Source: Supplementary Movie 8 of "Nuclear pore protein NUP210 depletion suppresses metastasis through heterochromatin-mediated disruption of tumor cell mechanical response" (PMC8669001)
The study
The authors remove or deplete NUP210 in mouse mammary tumour cell lines and test what this does to chromatin, the nucleus, cell adhesion, cell movement and metastasis.

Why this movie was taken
It is one of three matching movies from an automated random cell migration assay: control 4T1 cells (sg-Ctrl) and two CRISPR/Cas9 Nup210 knockout clones, N9 and N13. This one shows clone KO-N9. 4T1 is a mouse mammary tumour line. Living cells were seeded sparsely in 96-well polystyrene plates, so as to stay subconfluent, and their DNA was stained with Hoechst 33342 (shown in white on dark), so only nuclei are visible, not cell outlines. Single panel, 20x objective, 37 °C and 5% CO2, one image every 12 min for about 24 h; the clock is printed at top left. Scale bar 20 µm.

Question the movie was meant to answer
How, and how much, do Nup210 knockout cells move over about a day in culture, for comparison with control cells?

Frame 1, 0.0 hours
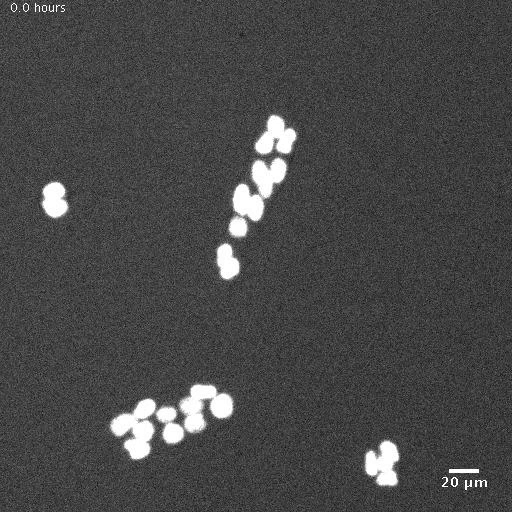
These are 4T1 mammary tumour cells lacking NUP210, a membrane-spanning nucleoporin of the nuclear pore. Cells like these normally crawl by pushing out actin-driven protrusions, gripping the substrate through integrin adhesions and contracting with myosin. The nucleus is carried along because LINC complexes tie its envelope to the cytoskeleton. Since NUP210 sits in that envelope, its loss could plausibly affect gene expression, chromatin or this mechanical link, and the movie tests whether movement changes. Nuclei stand in for cell position here, so protrusions and cell borders must be inferred.

At the start, the cells are not scattered singly but sit in four groups: an isolated pair, a small cluster of about four, and two larger groups of roughly ten or more, one drawn out as a chain over 100 µm long. Their nuclei, mostly 10–15 µm across, touch or overlap, so the cells are probably tightly packed and little spread. 4T1 cells are known to keep E-cadherin, although sparse cultures have only about half as much and move as loose clusters joined by thin membrane tethers (PMC5862898). Either kind of link fits this grouping, and clumped seeding or recent divisions could also produce it. Wide empty substrate surrounds every group, so space does not limit dispersal. Hoechst signal is saturated, so chromatin texture cannot be judged. One frame says nothing yet about motility.

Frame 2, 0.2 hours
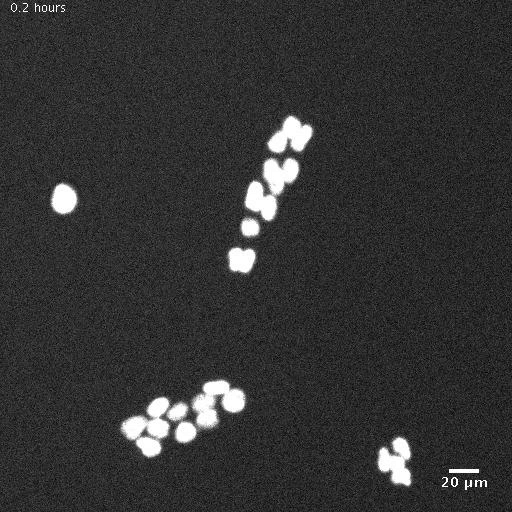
Cells at the edges of the groups are already rearranging, while most keep their neighbours. All four groups shift the same way by roughly 8 µm in these 12 minutes. Since separate groups are unlikely to crawl in step, this is almost certainly stage movement and should be subtracted before speed is judged.

What remains is local. At the free end of the chain, two nuclei that lay end to end now lie side by side, turning about their shared centre without leaving the chain. The isolated pair's nuclei draw together into a single rounded outline, probably by overlapping, although saturated Hoechst signal hides any boundary between them. Pairs of adherent epithelial cells are known to rotate around each other when actomyosin pulls on a shared junction, so intact cell–cell contacts could explain both changes. No cell breaks away, so knocked-out NUP210 does not prevent short-range movement, but dispersal remains untested.

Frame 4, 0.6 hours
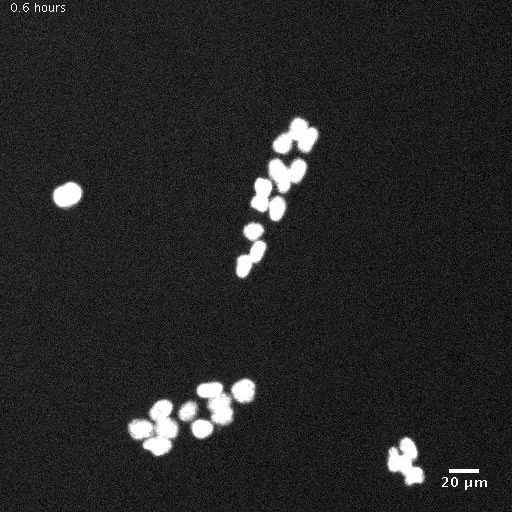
Cells lacking NUP210 keep changing places within their groups, and one contact at a group's edge may be loosening. In the larger compact group, the big round nucleus at the outer end and the elongated one beside it separate from touching to about 22 µm between centres, opening a dark gap. Allowing for a smaller common shift, each moves roughly 8 µm in 24 minutes, so at least some of these cells crawl actively. The cells may still adhere across the gap, because their unlabelled cytoplasm could span it.

The chain's terminal pair swings from side by side back to nearly end to end, mostly in the first 12 minutes, while the isolated pair's joint outline reorients. This supports mutual turning around a retained contact, probably driven by actomyosin. Mid-chain, one long outline resolves into two nuclei, more likely overlapping neighbours sliding apart than a division, since no mitotic figure is discernible. No cell leaves its group.

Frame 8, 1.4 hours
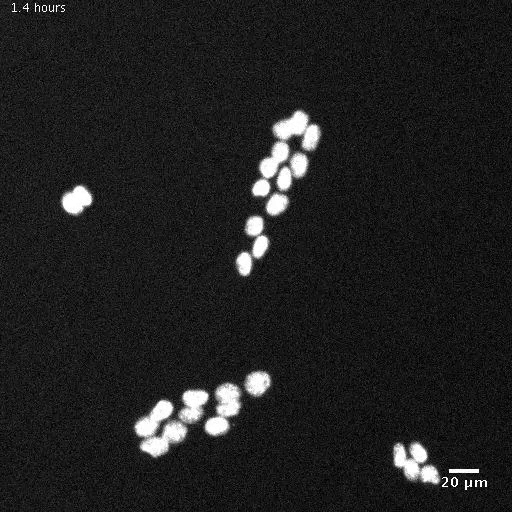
NUP210-knockout cells now slide past one another in coordinated sets, while the groups loosen but hold together. Along one flank of the chain, four neighbouring cells advance steadily about 9–13 µm toward the broad end in 48 minutes, closing the gap there, while cells on the opposite flank shift only about 2–4 µm. Such shear suggests cells crawling in file, pulling on junctions that slip and re-form, though that coupling is inferred.

In the larger group, the elongated nucleus retreats about 11 µm toward inner neighbours, mostly within 24 minutes, as the round outer nucleus and its companions move the other way. The opening noted earlier is thus partly neighbour exchange, since another cell now sits between those two.

The small cluster's nuclei resolve into four, and the isolated pair's outline becomes two-lobed as the pair travels roughly 7 µm. Cell spreading could separate and flatten nuclei; dimmer, patchier Hoechst fits this but could also be bleaching. No cell disperses alone.

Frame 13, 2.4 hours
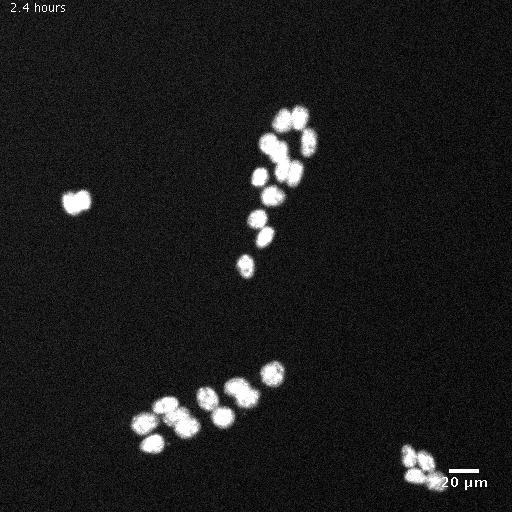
The larger group of NUP210-knockout cells is stretching as cells at one end advance while the other end holds its place. Over the hour the round outer nucleus steadily travels about 12 µm outward, and its companions follow by roughly 7–15 µm. Three nuclei at the opposite end shift only 2–3 µm. This resembles leader cells pulling followers through adherens junctions, but independent crawling in the same direction would look the same. Inside the group, two adjoining nuclei part from about 11 to 24 µm as one moves outward and the other back, so neighbour exchange continues.

In the chain, the earlier one-way shear becomes counterflow: one flank still advances toward the broad end, with one cell passing its neighbour after about 16 µm, while two cells opposite move 4–7 µm back. The terminal cell stays put as its neighbour withdraws, widening their spacing from 16 to 23 µm. The isolated pair turns without travelling, and the small cluster migrates about 5 µm together. Motility is therefore considerable, but no cell has clearly dispersed, and no division is apparent.

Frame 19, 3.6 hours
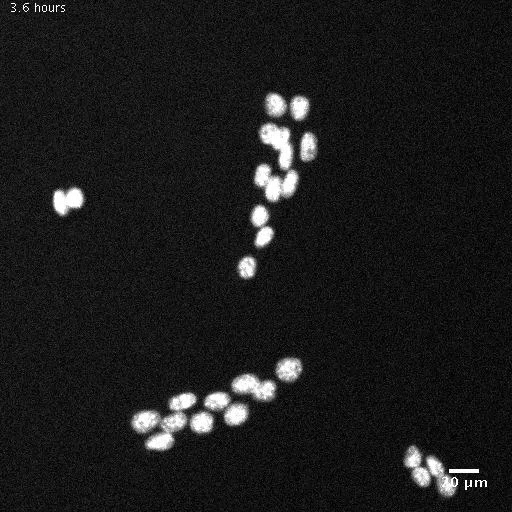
The larger group of NUP210-knockout cells now advances along most of its length. The round outer cell goes another 11 µm outward, as do two cells nearer the rear, while the rearmost holds within about 2 µm and its inner neighbour slips back roughly 4 µm. The inner gap fills as the group thins into a staggered double file. Rear cells joining in fits a pull relayed through junctions, though independent crawling in a shared direction remains possible.

In the chain, the counterflow persists. Two inner cells advance about 10 µm toward the broad end while their neighbour retreats 8 µm, so formerly touching nuclei now lie 19 µm apart. The leading pair advances and spreads from 12 to 17 µm, but the narrow tail hardly moves, so the chain stretches.

The isolated pair travels about 6 µm together and resolves into two nuclei; the small cluster drifts 3–8 µm. Patchier Hoechst in many nuclei may reveal mouse chromocentres as cells flatten. No cell leaves, and no division is apparent.

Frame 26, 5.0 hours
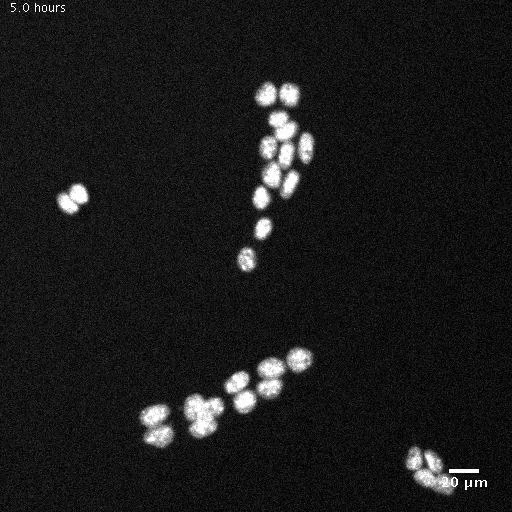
Individual cells now outrun the advance of the larger group, which weakens the idea that the leading cell tows passive followers. One rear-flank cell starts slowly, then crawls past its neighbour, covering about 38 µm in 1.4 hours, while that neighbour shifts only about 4 µm. Near the front, another cell gains about 20 µm and draws level with a companion that barely moves; the round leader advances about 10 µm. Such overtaking points to active crawling by each cell, probably with junctions that slip and re-form. Two rear cells lag, and their nuclei now sit clearly behind the rest, although cytoplasm may bridge the gap.

In the chain, one flank advances about 9–19 µm toward the broad end while the opposite flank mostly stays put, so shear replaces counterflow. The narrow tail finally follows, by about 5 µm. The isolated pair pivots roughly 25° with little travel, and the small cluster only shuffles. Speed therefore varies widely among knockout cells, but none disperses alone and no division is apparent.

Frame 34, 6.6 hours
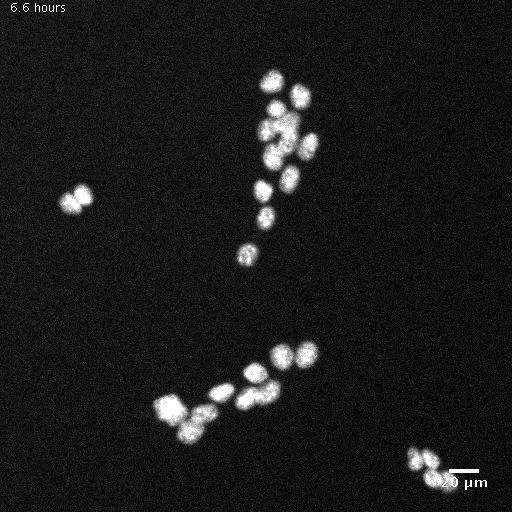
The rear pair of the larger group catches up, so the separation noted at 5.0 hours was temporary. After little progress for an hour, the trailing knockout cells rejoin within about 24 minutes. One nucleus moves roughly 15–20 µm, and the two merge into one outline about 20 µm across. A persisting cell–cell link whose contraction snapped the rear forward could explain this, but one cell crawling over the other is also possible; the missing boundary probably reflects overlap, not fusion.

Motion elsewhere in this group is uneven. One flank gains about 11–14 µm, while two opposite cells advance about 6–7 µm and then slip back, so direction can reverse within half an hour.

In the chain, inner cells crowd 9–12 µm toward the broad end past nearly stationary flank neighbours. The leading two spread to 21 µm apart, and the tail cell lags at 27 µm. The isolated pair barely moves, and two cells of the small cluster shift about 5 µm. Cells remain grouped, with no identifiable division.

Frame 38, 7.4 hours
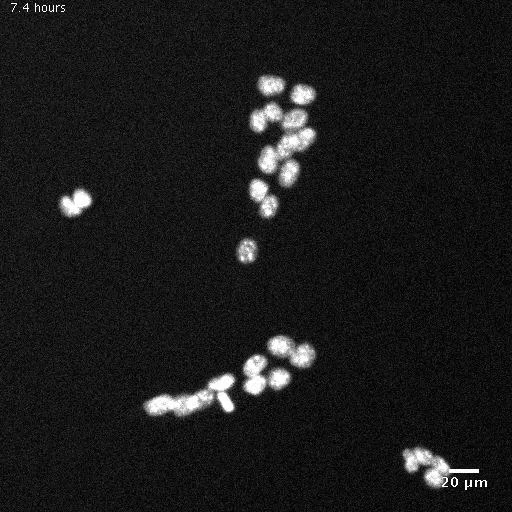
A NUP210-knockout cell in the larger group has entered mitosis, the first clear division stage seen here. The lower rear nucleus is still rounded at 7.0 hours. By 7.2 hours it is a compact, ragged chromatin mass, consistent with prometaphase, and by 7.4 hours a sharp bar about 14 µm long, almost certainly a metaphase plate edge-on. Losing this nucleoporin therefore does not block entry into mitosis, when mammalian pores normally disassemble, although chromosome segregation remains unseen. The chromosomes shift roughly 30 µm inward in 24 minutes. Mitotic rounding usually weakens substrate adhesion, so retained contacts could be drawing this cell along.

Beside it, the merged outline resolves into two nuclei about 16 µm apart, supporting overlap rather than fusion.

In the chain, the tail cell advances only about 3 µm while its neighbour gains 9 µm, widening their spacing to 33 µm. Contact there is increasingly uncertain. The isolated pair stays put.

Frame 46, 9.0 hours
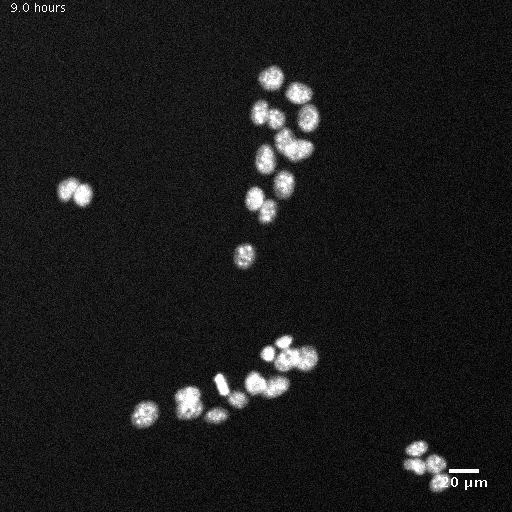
Cells without NUP210 can segregate their chromosomes and rebuild daughter nuclei. The plate seen at 7.4 hours splits into two chromatin bars about 18 µm apart within 12 minutes, confirming metaphase followed by anaphase. By 9.0 hours its probable daughters are dimmer, oval nuclei, so chromatin has decondensed. NUP210 is known to join reforming pores late, and these nuclei evidently form without it, though pore function is not tested.

Two more mitoses follow in the same larger group. A cell at its outer edge shows a plate at 8.2 hours, separates by 8.4, and now has two small, still compact daughter nuclei. Another cell holds a plate from 8.8 hours. Shared ancestry could explain the clustering, but so could chance.

Migration continues around them: one neighbour crawls about 20 µm to the new daughters, while the group's far-end cell moves about 11 µm outward, widening its spacing to 30 µm. The isolated pair turns about 50° and travels 7 µm. The chain's tail remains about 33 µm behind.

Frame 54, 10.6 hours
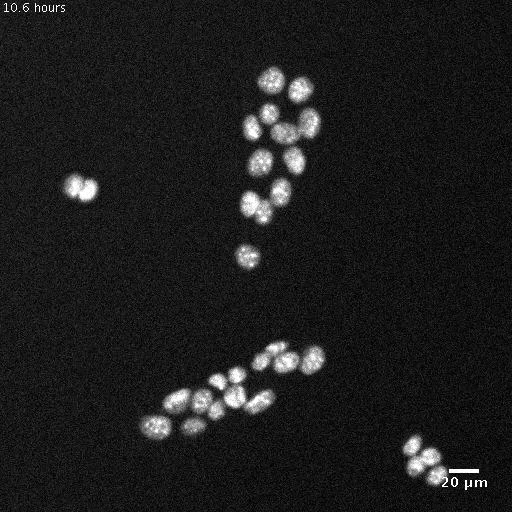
The third dividing NUP210-knockout cell completes segregation, so all three mitoses seen in this group have produced two daughters without the nucleoporin. Its plate becomes two compact chromatin masses about 22 µm apart by 9.2 hours. They draw back to about 14 µm by 9.6 hours and stay close as the Hoechst signal dims and the nuclei enlarge, consistent with chromatin decondensing after anaphase. The drawing together probably reflects spindle disassembly and daughters respreading beside each other. The outer-edge daughters likewise enlarge and remain adjacent.

Division does not halt migration. The first division's probable daughters travel about 16 µm together toward the far end, as do two neighbours, while the cells around the outer-edge daughters hold their place. The far-end cell moves back inward, narrowing its spacing from 30 to about 23 µm, so that separation was reversible.

In the chain, two overlapping nuclei part from 12 to 20 µm, mostly after 10.0 hours. The tail cell still sits about 32 µm away, neither rejoining nor dispersing.

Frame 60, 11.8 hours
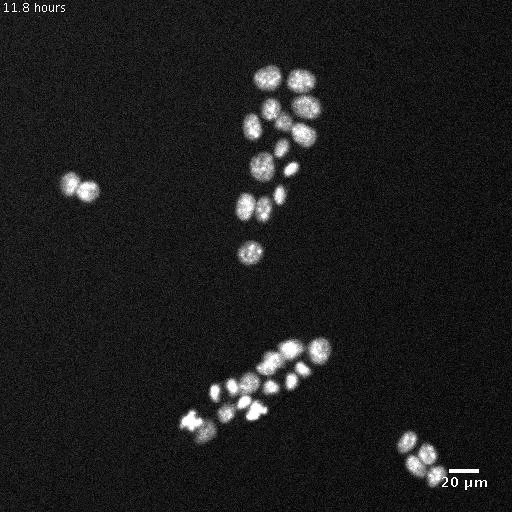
A wave of mitosis now runs through both large groups of NUP210-knockout cells. In 1.2 hours, five cells segregate their chromosomes: two in the chain, its first identifiable divisions, and three in the larger group, where two more cells show ragged, condensed chromatin typical of prometaphase. Plates split promptly, generally by the next 12-minute image, so most of these cells evidently satisfy the spindle checkpoint without delay. The chain's first daughters are already dimmer, oval nuclei about 36 minutes after anaphase. This many divisions favours partial cell-cycle synchrony over chance, probably from shared ancestry or common recovery after seeding.

Division coincides with the larger group pulling together, from about 115 to 99 µm long. Its far-end cell moves inward about 24 µm, 16 µm of it as it enters mitosis, while another cell shifts roughly 20 µm inward, mostly before its plate forms. Loosened substrate adhesion with retained neighbour contacts could explain the first, whereas the second probably includes crawling. The chain's tail cell remains about 30 µm away.

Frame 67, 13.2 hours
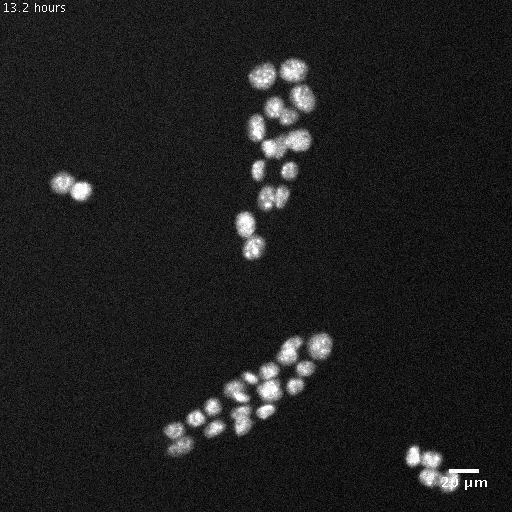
The mitotic wave runs on among the NUP210-knockout cells. Both prometaphase cells in the larger group align plates by 12.0 hours and segregate by 12.2, and their daughters are now dimmer, rounder nuclei. A third cell there forms a probable plate by 12.6 hours, which appears turned through about a right angle at 12.8, and two compact masses by 13.0. In the chain, a large smooth nucleus at 12.2 hours becomes a kinked chromosome bar at 12.4, two closely spaced bars at 12.6, and well-separated masses at 12.8, so mitotic entry and segregation remain quick.

As daughters respread, the larger group lengthens again, from about 98 to 113 µm. Its far-end daughters and the dim nucleus beside them, a probable daughter of the 7.6-hour division, move about 12–20 µm outward while the round cell at the other end barely shifts. Renewed adhesion after mitosis could help the new daughters, but the older daughter must crawl or be pulled.

The chain's tail regains company: its neighbour moves back about 12 µm, mostly between 12.4 and 12.8 hours, narrowing the spacing from 31 to 17 µm. A persistent cytoplasmic link or chance re-encounter could explain this. The small cluster travels roughly 5–12 µm together.

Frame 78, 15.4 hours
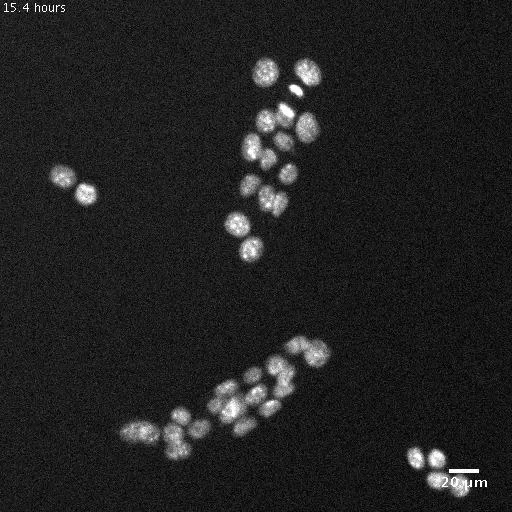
NUP210-knockout cells are spreading out after the mitotic wave, mainly at the larger group's far end. The outermost cell crawls about 34 µm outward and its neighbour about 17 µm, lining up ahead of the rest, while the round cell at the opposite end shifts roughly 5 µm inward. The group lengthens from about 113 to 133 µm. Restored adhesion after division could help, and extra daughters may add crowding pressure; mid-group nuclei pile up and only partly separate. No new division is evident here.

In the chain, a large nucleus moves about 10 µm inward and still looks intact at 15.0 hours, yet has two anaphase masses about 15 µm apart by 15.4, so segregation remains quick. Flanks again counterflow by about 10–13 µm, and the tail keeps its neighbour.

The isolated pair parts from 14 to 19 µm. It and the four-cell cluster remain undivided, favouring shared ancestry or local conditions over common recovery from seeding as the source of synchrony.

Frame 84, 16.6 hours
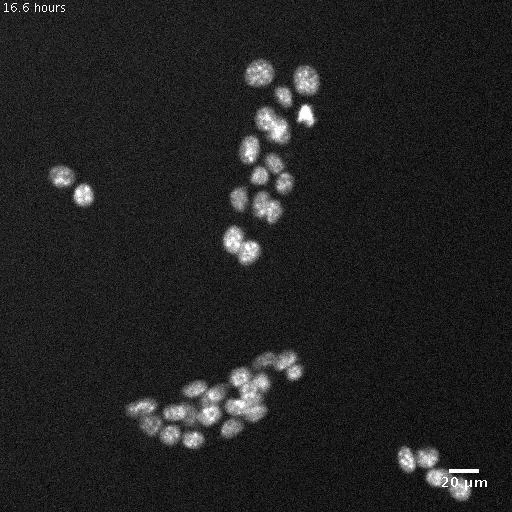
Mitosis continues among the NUP210-knockout cells, and the larger group again shortens as one of its end cells divides, from about 135 to 106 µm. The round cell at that end slips about 7 µm inward while its nucleus still looks intact, then another 22 µm between 15.8 and 16.2 hours as its chromatin condenses into a plate. The fast phase coincides with mitotic entry, as at 11.8 hours, supporting the idea that weakened substrate grip lets retained junctions pull a rounding cell inward. Its neighbour also moves about 12 µm inward, so crawling or group-wide contraction may contribute. The plate has split by 16.4 hours, and small, dimmer daughters follow by 16.6.

In the chain, the earlier anaphase yields decondensed daughters about 22 µm apart. A large neighbour, intact at 16.4 hours, is now a ragged, compact mass, probably prometaphase. The tail's neighbour draws closer, narrowing their spacing from 19 to 14 µm. The isolated pair holds still, and two small-cluster cells shift about 6 µm; both groups remain undivided.

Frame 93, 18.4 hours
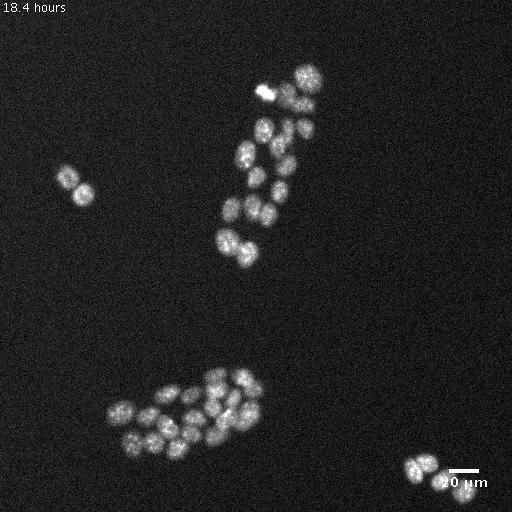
NUP210-knockout cells draw together at the rear of the larger group while its far end crawls onward, shortening the group from about 105 to 90 µm. The newest daughters and an undivided neighbour move roughly 30 µm inward, most of it between 16.8 and 17.2 hours, after the daughters' chromatin has decondensed. Mitotic detachment alone therefore cannot explain this. Contraction through retained junctions, probably combined with crawling, fits better. Two far-end cells advance steadily by 14–18 µm. Brief bright piles resolve into separate nuclei, so they were overlaps.

In the chain, the prometaphase cell aligns its chromosomes by 16.8 hours and has segregated them by 17.2; its daughters now look decondensed, about 16 µm apart. A large end nucleus, still intact at 18.0 hours, becomes a compact, plate-like mass by 18.4 as it shifts about 10 µm inward, so mitotic entry again coincides with retreat. Its similarly large neighbour may be in G2. The isolated pair closes from 19 to 16 µm; it and the small cluster remain undivided.

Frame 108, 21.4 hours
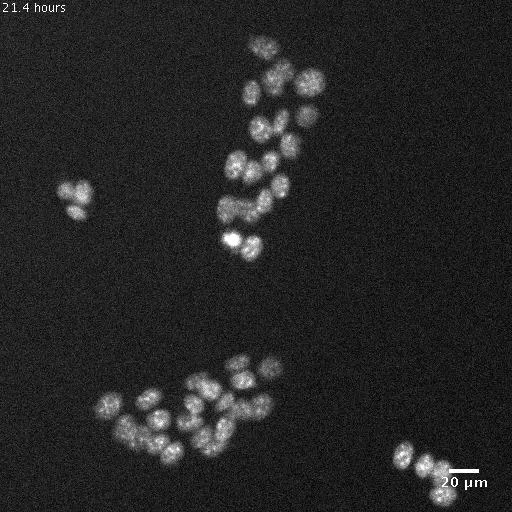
The isolated pair of NUP210-knockout cells joins the division activity: one member shows a plate-like chromatin mass by 18.8 hours, and by 19.2 two compact daughters lie beside at least one small, dimmer nucleus. That dimmer nucleus is smaller than the partner was before and holds only about half its Hoechst signal, so the partner is probably already two nuclei, one of them overlapped by a daughter. No mitotic figure shows when this happened; it could have divided alongside its neighbour or been two overlapping nuclei beforehand. The pair was therefore cycling, only later than the main wave.

In the chain, the plate at the broad end segregates by 18.8 hours and its daughters have decondensed by 19.4. An adjoining cell, probably crawling, moves about 25 µm outward in that hour, then slows. The large nucleus suspected to be in G2 still has not divided. At the narrow end, a nucleus that had become large and smooth condenses into a compact mitotic mass between 20.8 and 21.4 hours, closing on its neighbour from about 23 to 14 µm. This again links mitotic entry with retreat, consistent with weakened substrate grip.

The larger group re-expands from about 90 to 110 µm as its rear cell moves 17 µm outward, so its contraction was reversible. The small cluster rearranges, still undivided.

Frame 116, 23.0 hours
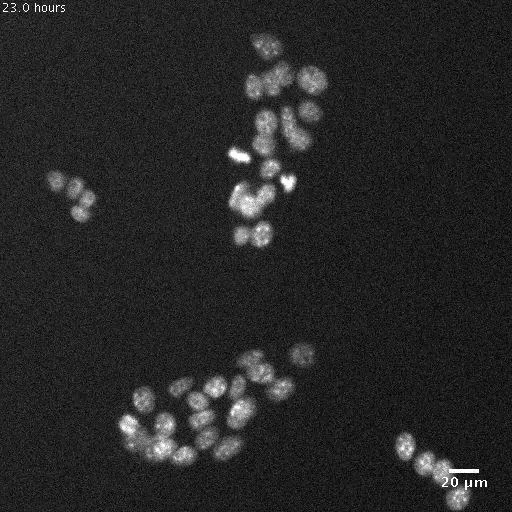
Division and migration continue together among the NUP210-knockout cells. At the chain's narrow end, the compact mass becomes a plate by 21.6 hours and two compact masses about 17 µm apart by 21.8. One daughter stays at the end; the other joins the bright pile inward of it. A second mitotic burst begins mid-chain. One large nucleus, intact at 22.6 hours, is ragged by 22.8 and a metaphase plate by 23.0, and a nearby cell is now condensed.

In the larger group, one end cell barely moves until 22.6 hours, then shifts about 20 µm inward as its chromatin condenses, again linking mitotic entry to retreat through probable retained junctions. Cells at the opposite end crawl about 13–23 µm outward, so the group still lengthens to about 126 µm.

The isolated pair now shows four small nuclei of similar size and Hoechst content, as a nucleus hidden by overlap slides out without any mitotic figure. The large suspected G2 nucleus stays intact, and the small cluster remains undivided.

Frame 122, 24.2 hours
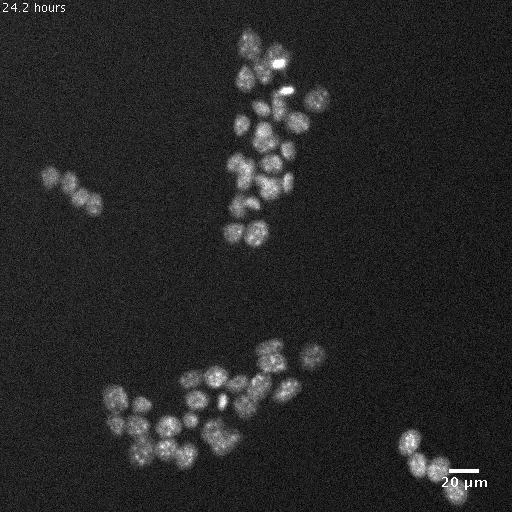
The second mitotic burst completes in the chain, and the large nucleus long suspected to be in G2 finally divides. The two condensed mid-chain cells segregate by 23.2 hours. A third cell there shows a plate at 23.4, has split by 23.6, and its daughters have decondensed by 24.0. The large nucleus, intact at 23.6, condenses by 23.8, aligns a plate by 24.0 and holds two chromatin masses about 18 µm apart by 24.2, having moved roughly 15 µm inward during mitotic entry. NUP210-deficient cells thus still segregate quickly, and rounding again coincides with retreat.

In the larger group, the end cell that slipped inward as it condensed also segregates, giving two masses about 18 µm apart by 23.2 hours, and its daughters soon dim. An inner cell there goes from a plate at 23.8 to two masses at 24.0. One end cell crawls steadily outward by about 19 µm, extending the group from 126 to 140 µm. The isolated pair's four descendants straighten into a file; the small cluster remains undivided. After a day, cells have crawled, exchanged neighbours and divided, yet none has clearly dispersed. Only the control movie can show whether NUP210 loss changed their speed.

